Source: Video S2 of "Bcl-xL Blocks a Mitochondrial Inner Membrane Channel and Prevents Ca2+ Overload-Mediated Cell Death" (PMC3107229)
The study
The authors expose human neuroblastoma SH-SY5Y cells to ionomycin, a calcium ionophore used to overload cells with calcium, and use single-cell imaging and patch-clamp recording to test whether the Bcl-2 family protein Bcl-xL alters the mitochondrial response. They compare cells stably overexpressing Bcl-xL with empty-vector cells (Neo).

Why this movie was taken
It is the Bcl-xL member of a pair; Video S1 shows Neo cells under the same conditions. Live SH-SY5Y/Bcl-xL cells are loaded with TMRM (red), a dye that accumulates in mitochondria according to their membrane potential, and exposed to 2 µM ionomycin. Single panel, widefield epifluorescence, 100× oil objective. Images were taken every 15 s over 10 min; the methods describe 10 Z-planes (250 nm thick) per time point, recorded so that movement out of focus is not mistaken for signal change. No clock or scale bar is visible in the first and last frames, and the exact frame of ionomycin addition is not marked.

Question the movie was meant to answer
How do the intensity and distribution of TMRM fluorescence behave over time in Bcl-xL-overexpressing cells exposed to ionomycin?

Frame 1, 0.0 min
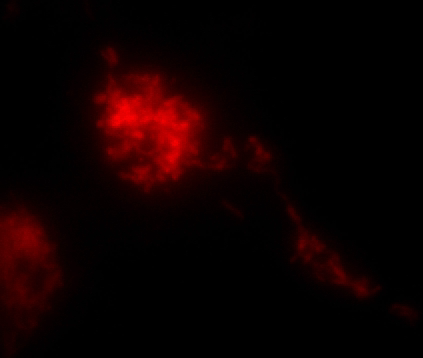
These SH-SY5Y neuroblastoma cells keep their mitochondria charged: the respiratory chain pumps protons out across the inner membrane, and the resulting negative matrix draws in the cation TMRM. The same voltage drives ATP synthesis and pulls in calcium through the uniporter. Ionomycin carries calcium across membranes and so floods the cytosol. In many cells, heavy mitochondrial calcium uptake drains the potential and can open the permeability transition pore, releasing TMRM. Bcl-xL, overexpressed here, sits largely on the outer mitochondrial membrane and is known for blocking Bax/Bak-driven permeabilisation; the experiment asks whether it also changes how mitochondria handle calcium overload.

At this point the mitochondria are polarised, since TMRM is concentrated in discrete organelles with little signal between them. They crowd one part of the cell as a dense, partly overlapping mass, and smaller clusters and short threads trail away from it to a second, elongated cluster. That trail could follow a neurite or the edge of a broader cell body, because TMRM in the organelles alone does not show where the cell's border lies. The mass's greater brightness partly reflects stacked mitochondria, so it need not mean higher potential there. The neighbouring cell is dimmer and blurred, probably because it lies partly out of focus. Whether ionomycin has already arrived cannot be told, but no collapse of potential is evident.

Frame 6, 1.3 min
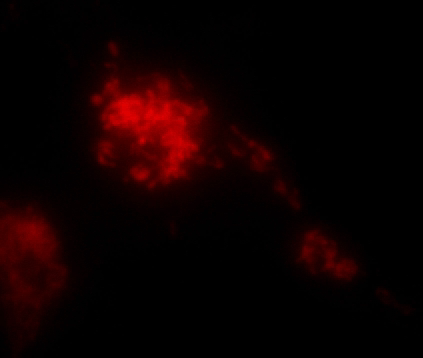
The mitochondria keep their membrane potential while being rearranged: after more than a minute TMRM is still confined to discrete organelles, with no obvious spill into the cytosol. The dense mass is about 7% dimmer than at the start, but the neighbouring cell has faded by about as much. Bleaching or slow loss of dye shared by both cells could therefore explain the dimming as well as a small depolarisation could.

The clearer change is in organisation. The thin mitochondrial thread that reached the far cluster parts from it between 0.5 and 0.8 min, leaving a gap; what remains of the thread shortens and thickens on the near side, and the elongated network of the far cluster draws together into a compact ring and clump. In the main mass a mitochondria-poor area opens low down and rounder units stand out at the edge. If ionomycin is already acting, calcium could be driving this: in U2OS cells ionomycin brings actin and then Drp1 to mitochondria and raises the fission rate [PMC4755738], and calcium binding to Miro can halt transport elsewhere. Ordinary movement, cell retraction or a focus shift could also contribute, and no individual fission event can be resolved.

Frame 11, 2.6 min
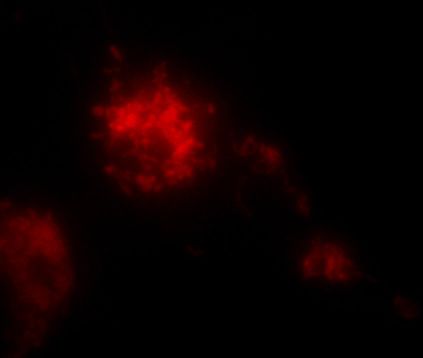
The mitochondria stay polarised and keep moving. TMRM remains in discrete organelles throughout the cell, with almost no diffuse signal between them, so there is still no sign of a cell-wide permeability transition. The main mass slips a little further, to about 12% below its starting brightness, with a brief dip at 2.3 min that has partly recovered by 2.6 min. The neighbour has faded by nearly as much, so slow bleaching or dye loss is as likely as depolarisation. If ionomycin is already acting, proton pumping is probably keeping up with calcium entry, but Bcl-xL's contribution cannot be judged from this cell alone.

Mitochondria between the mass and the far cluster bend and regroup, and a thin curved one becomes visible beside them from about 2.1 min, having moved or come into focus. A faint mitochondrion below the mass travels steadily outward and turns, further than the slight shift of the whole field. This weakens the earlier suggestion of calcium-stalled transport, and the surviving threads argue against wholesale fragmentation.

The ring and adjoining clump of the far cluster merge into one tighter group by 2.3 min, perhaps because the cell is contracting or its mitochondria are regrouping; a tilt in focus could look similar.

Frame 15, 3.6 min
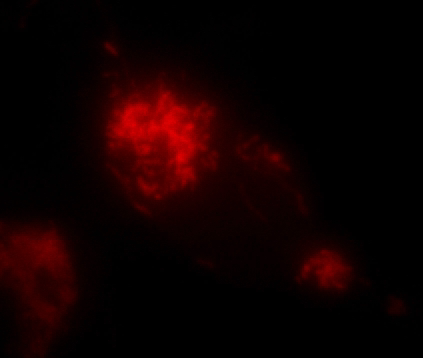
TMRM is beginning to appear in the cytosol while most of it stays inside mitochondria. A diffuse signal is just detectable at 2.8 min, is clear near the main mass by 3.1 min, and by 3.6 min fills the space between the mass and the far cluster with a clear lower margin. It shows one broad cell body, with the connecting mitochondria along its margin and the cluster at its far end. The organelles are not dimmer; the mass is slightly brighter than at 2.6 min and the whole cell's TMRM signal is up by about a fifth. Dye merely moving from matrix to cytosol at constant brightness would have dimmed the mitochondria, so self-quenched dye may be brightening as it leaves them, or a more negative plasma membrane may be drawing more in. Either way there is no cell-wide permeability transition. A focus change could contribute.

From about 2.8 min, as the haze begins, the neighbouring cell starts to draw away. The coincidence suggests that ionomycin is now acting on both, though its arrival is not marked.

The main mass loses its rounded protrusion by 3.3 min, while slender mitochondria align along the lower edge and the travelling one follows that margin. These threads still argue against wholesale fragmentation. The far cluster rounds up further; its connecting mitochondria fade at 3.1 min and return, probably through focus.

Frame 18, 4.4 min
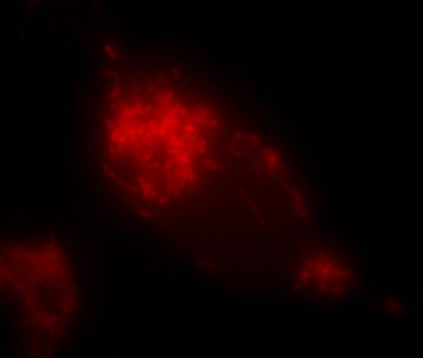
The mitochondria are probably releasing some TMRM while staying polarised. The diffuse signal between the main mass and the far cluster doubles between 3.6 and 4.4 min. The mass does not dim over this time, though its organelles stand out slightly less against the haze, and the cell as a whole grows brighter by about a fifth. A simple transfer of dye cannot raise the total. In hippocampal neurons at 100 nM TMRM, uncoupling with FCCP raised whole-cell fluorescence because dye leaving the mitochondria became unquenched [PMC3587568]. The same effect with gradual partial depolarisation is a likely reading here. Extra uptake across a more negative plasma membrane, a thicker, contracting cell or a focus shift could add to it. With organelles still distinct, there is no sign of an abrupt, cell-wide permeability transition.

The hazy, mitochondria-poor region may hold the nucleus, which small dyes such as TMRM can enter, with the thin mitochondrion lying above or below it. A faint haze also appears at 4.1–4.4 min in a process on the opposite side of the main mass.

Mitochondria on the cell's far side regroup into a loose ring, a clump and a longer curved thread, so fragmentation is still not general. The neighbour's upper edge keeps drawing back, perhaps through contraction.

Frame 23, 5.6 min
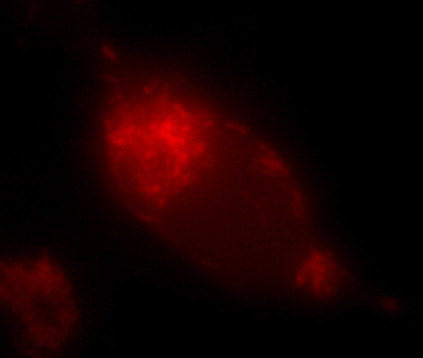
The mitochondria are giving up more TMRM to the rest of the cell, most likely through gradual partial depolarisation with unquenching of the released dye. The diffuse signal climbs fastest up to about 4.9 min and then slows as it fills the mitochondria-poor region evenly. By 5.6 min the cell's total TMRM signal is about 80% above its 2.3 min low. Haze also builds within the main mass, and individual organelles stand out clearly less, most of all in its lower part, while its core stays bright and the far-side thread and far cluster remain visible. Mitochondria therefore still hold charge, perhaps unequally, though stacking also brightens the core. Calcium entry or leak is probably outpacing proton pumping in some of them, without a synchronous, cell-wide collapse. The process on the opposite side of the mass fills with haze too, so the release is not confined to the region over the presumed nucleus.

The thin mitochondrion over the presumed nucleus almost vanishes at 5.4 min and is faintly back at 5.6 min, so movement through focus is more likely there than irreversible discharge. The far-side ring gives way to a short marginal thread by 4.9 min, so rearrangement continues. The neighbour draws back further without a rise in its darker, probably nuclear area, suggesting that cells respond differently.

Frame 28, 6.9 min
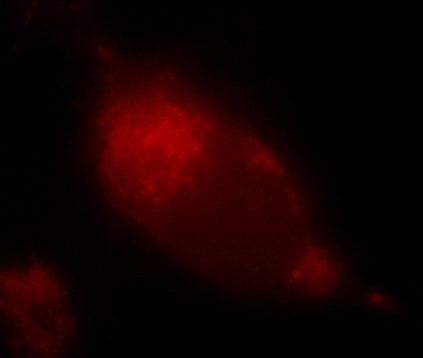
The mitochondria of the central mass are losing more of their potential, still gradually and without a synchronous collapse. Their bright core dims progressively, and individual organelles sink into a smoother haze. The thread along the cell's lower margin fades, and the thin one over the presumed nucleus can no longer be made out. Distinct mitochondria persist on the far side and in the far cluster, so part of the population still holds charge and a purely field-wide focus change is unlikely, though local defocus could add blur.

The diffuse signal over the presumed nucleus stays high but rises little now. TMRM released from the matrix may be leaving across the plasma membrane about as fast as it arrives, or plasma-membrane depolarisation may be limiting its retention. Proton pumping is probably still partly opposing calcium entry; brief pore openings in some mitochondria would look similar.

The neighbour keeps distinct mitochondria around a darker, probably nuclear area, supporting unequal responses between cells.

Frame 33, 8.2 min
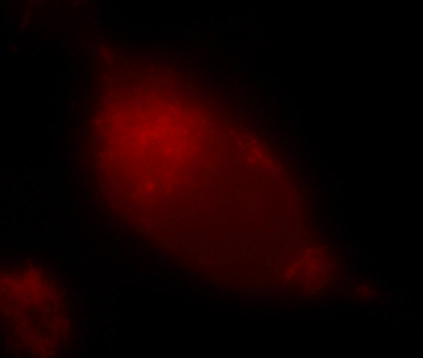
The central mitochondria continue to lose charge slowly, and the dissipation is probably spreading to the periphery. The main mass dims and its granular texture melts into haze, most clearly after 7.4 min. The mitochondria along the far margin disappear by about 7.7 min, and the far cluster becomes fainter and less distinct. Some focus loss probably adds to the blur, but the neighbour holds its brightness, which argues against uniform bleaching.

The diffuse TMRM over the presumed nucleus barely changes while the central mass dims. Released dye is therefore probably leaving across the plasma membrane rather than accumulating in the cytosol, although defocus weakens that inference.

Polarisation has not vanished: a compact spot persists at the mass's lower edge, and far-side mitochondria remain visible. The spot could be a rounded, still-charged mitochondrion or several overlapping ones. Another stands out in the core at 7.7–7.9 min and is lost by 8.2 min, through discharge or movement out of focus. The gradual, uneven decline still favours calcium load or leak outpacing proton pumping over simultaneous pore opening.

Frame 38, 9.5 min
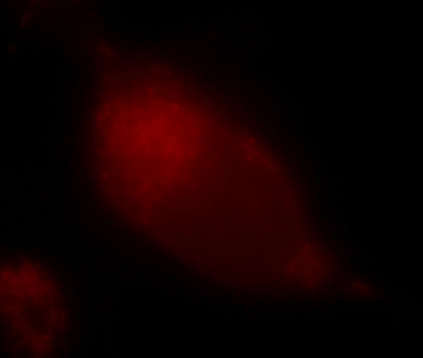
The mitochondria continue to discharge slowly. TMRM declines a little further in the central mass, and the far-side mitochondria and far cluster grow fainter and less distinct. The central mass still stands more than twofold above the diffuse signal over the presumed nucleus, so part of the population may retain some potential. That contrast is weaker evidence than it looks, since stacking, dye bound to discharged mitochondria or a thicker part of the cell could also maintain it; in the Neo movie a perinuclear band still outshines the nucleus after its mitochondria have lost their detail. The diffuse signal slips slightly instead of rising, in keeping with released dye leaving the cell.

The compact spot at the mass's lower edge weakens, brightens again at 9.2 min and is hard to find by 9.5 min. This reversibility suggests movement through focus or a transient change in potential, rather than one irreversible pore opening. The neighbour still shows structured mitochondria, so responses remain unequal.

Proton pumping is probably still opposing the calcium load or leak. Slow decline alone does not demonstrate protection by Bcl-xL, because the main Neo cell also loses its mitochondrial signal gradually; what matters is how fast and how completely each cell loses its dye.

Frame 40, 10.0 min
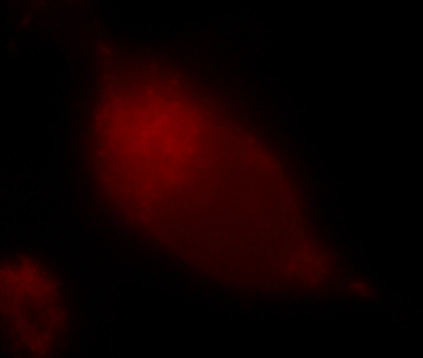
The mitochondria end the recording with their TMRM partly lost, and with no late collapse. Over this half minute the central mass keeps most of its TMRM and still stands above the nearly steady diffuse signal over the presumed nucleus. The far-side mitochondria fade from a distinct clump into the haze, through further discharge or movement out of focus. A small group at the cell's tip, beyond the dim far cluster, stays distinct and looks slightly sharper, so loss of charge is still not uniform. That tip now lies closer to the cell body than it did at 3 min, so the cell has also drawn itself in.

Over the ten minutes, TMRM first appeared outside the mitochondria while they remained bright and the whole cell brightened, then declined slowly within them. That sequence fits partial depolarisation with unquenching of the released dye, as calcium load or leak gradually outpaced proton pumping; bleaching, contraction and defocus may add to it. Bcl-xL has not visibly prevented the loss in this cell. It may be slowing it, since the main Neo cell loses a larger share of its TMRM after its own peak, but one cell of each kind, without a marked ionomycin addition, cannot settle that.

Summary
The respiratory chain keeps the mitochondrial matrix negative, so TMRM collects there. Ionomycin-driven calcium entry can draw on that potential, or open the permeability transition pore, and release the dye. From 0 to about 2.6 min the mitochondria stayed polarised, apart from a slow dimming of about 12% shared with the neighbour, while rearranging: the thread to the far cluster parted from it by 0.8 min and the cluster compacted by 2.3 min, yet surviving threads argued against wholesale fragmentation. From about 2.8–3.1 min diffuse TMRM appeared across the cytosol and presumed nucleus, rising fastest until about 4.9 min. The mass did not dim meanwhile, and the whole cell's signal rose by about 80% by 5.6 min, more than simple transfer of dye can explain; release of self-quenched dye would explain it. From about 6 min the diffuse signal levelled off while the central mass dimmed by about a third by the end. Its organelle detail had halved by 6.9 min and kept falling. At 10.0 min the mass still stood above the haze, so some potential may have remained. The likely process is calcium load or leak gradually outpacing proton pumping, without synchronous collapse. Contraction of the cell, defocus and bleaching may contribute, and the neighbouring cell kept structured mitochondria.

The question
In the main Bcl-xL cell, TMRM is not held unchanged. It stays punctate to about 2.6 min (0.0 and 2.6 min frames), then appears in the cytosol and presumed nucleus while mitochondria stay bright (3.6 to 5.6 min), and mitochondrial signal then declines gradually with loss of organelle detail (8.2 and 10.0 min). The neighbour keeps structured mitochondria throughout, though its brightest parts fade by about a quarter. No abrupt, cell-wide loss occurs. In Video S1 the main Neo cell follows the same sequence: haze first, then gradual loss of mitochondrial detail. Four minutes after its peak, at the stated frame interval, the Bcl-xL cell still has about 78% of its peak TMRM signal, against about 63% for the Neo cell. Loss of organelle detail is similar, to about 30% of the start in both. Within this pair Bcl-xL therefore goes with slower loss of dye, not with intact mitochondrial signal. The movie answers the descriptive question clearly for this cell, but protection is only suggested: there are few cells, ionomycin addition is not marked, haze is present earlier in the Neo movie, and the display settings of the two movies may differ.

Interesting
1. The neighbouring cell starts to draw away at about 2.8 min, just as haze appears in the main cell, yet it keeps distinct mitochondria and gains no comparable haze. Calcium may reach both cells together, with contraction in one and dye release in the other reflecting calcium load, Bcl-xL level or respiratory reserve. The timing and the difference are fairly certain, the cause unknown. Test: image TMRM with a calcium indicator and tagged Bcl-xL, correlating them cell by cell.

2. The far mitochondria compact by 2.3 min, before diffuse TMRM appears. Calcium-driven contraction or altered transport could precede depolarisation. I am moderately sure of the order, but unsure that calcium causes it. Test: use a potential-independent mitochondrial marker, vehicle and calcium-free controls, and calcineurin, Drp1 or myosin inhibitors.

3. The whole cell brightens by about 80% before it fades. In hippocampal neurons FCCP raises whole-cell TMRM fluorescence by unquenching dye that leaves mitochondria [PMC3587568], so the rise may report release, and the later plateau and fall may report dye leaving across a depolarising plasma membrane. Plasma-membrane hyperpolarisation, contraction or focus could also raise the signal. The rise is certain within this recording, its cause only probable. Test: compare TMRM doses or use two-wavelength excitation, add a plasma-membrane potential indicator and finish with FCCP.

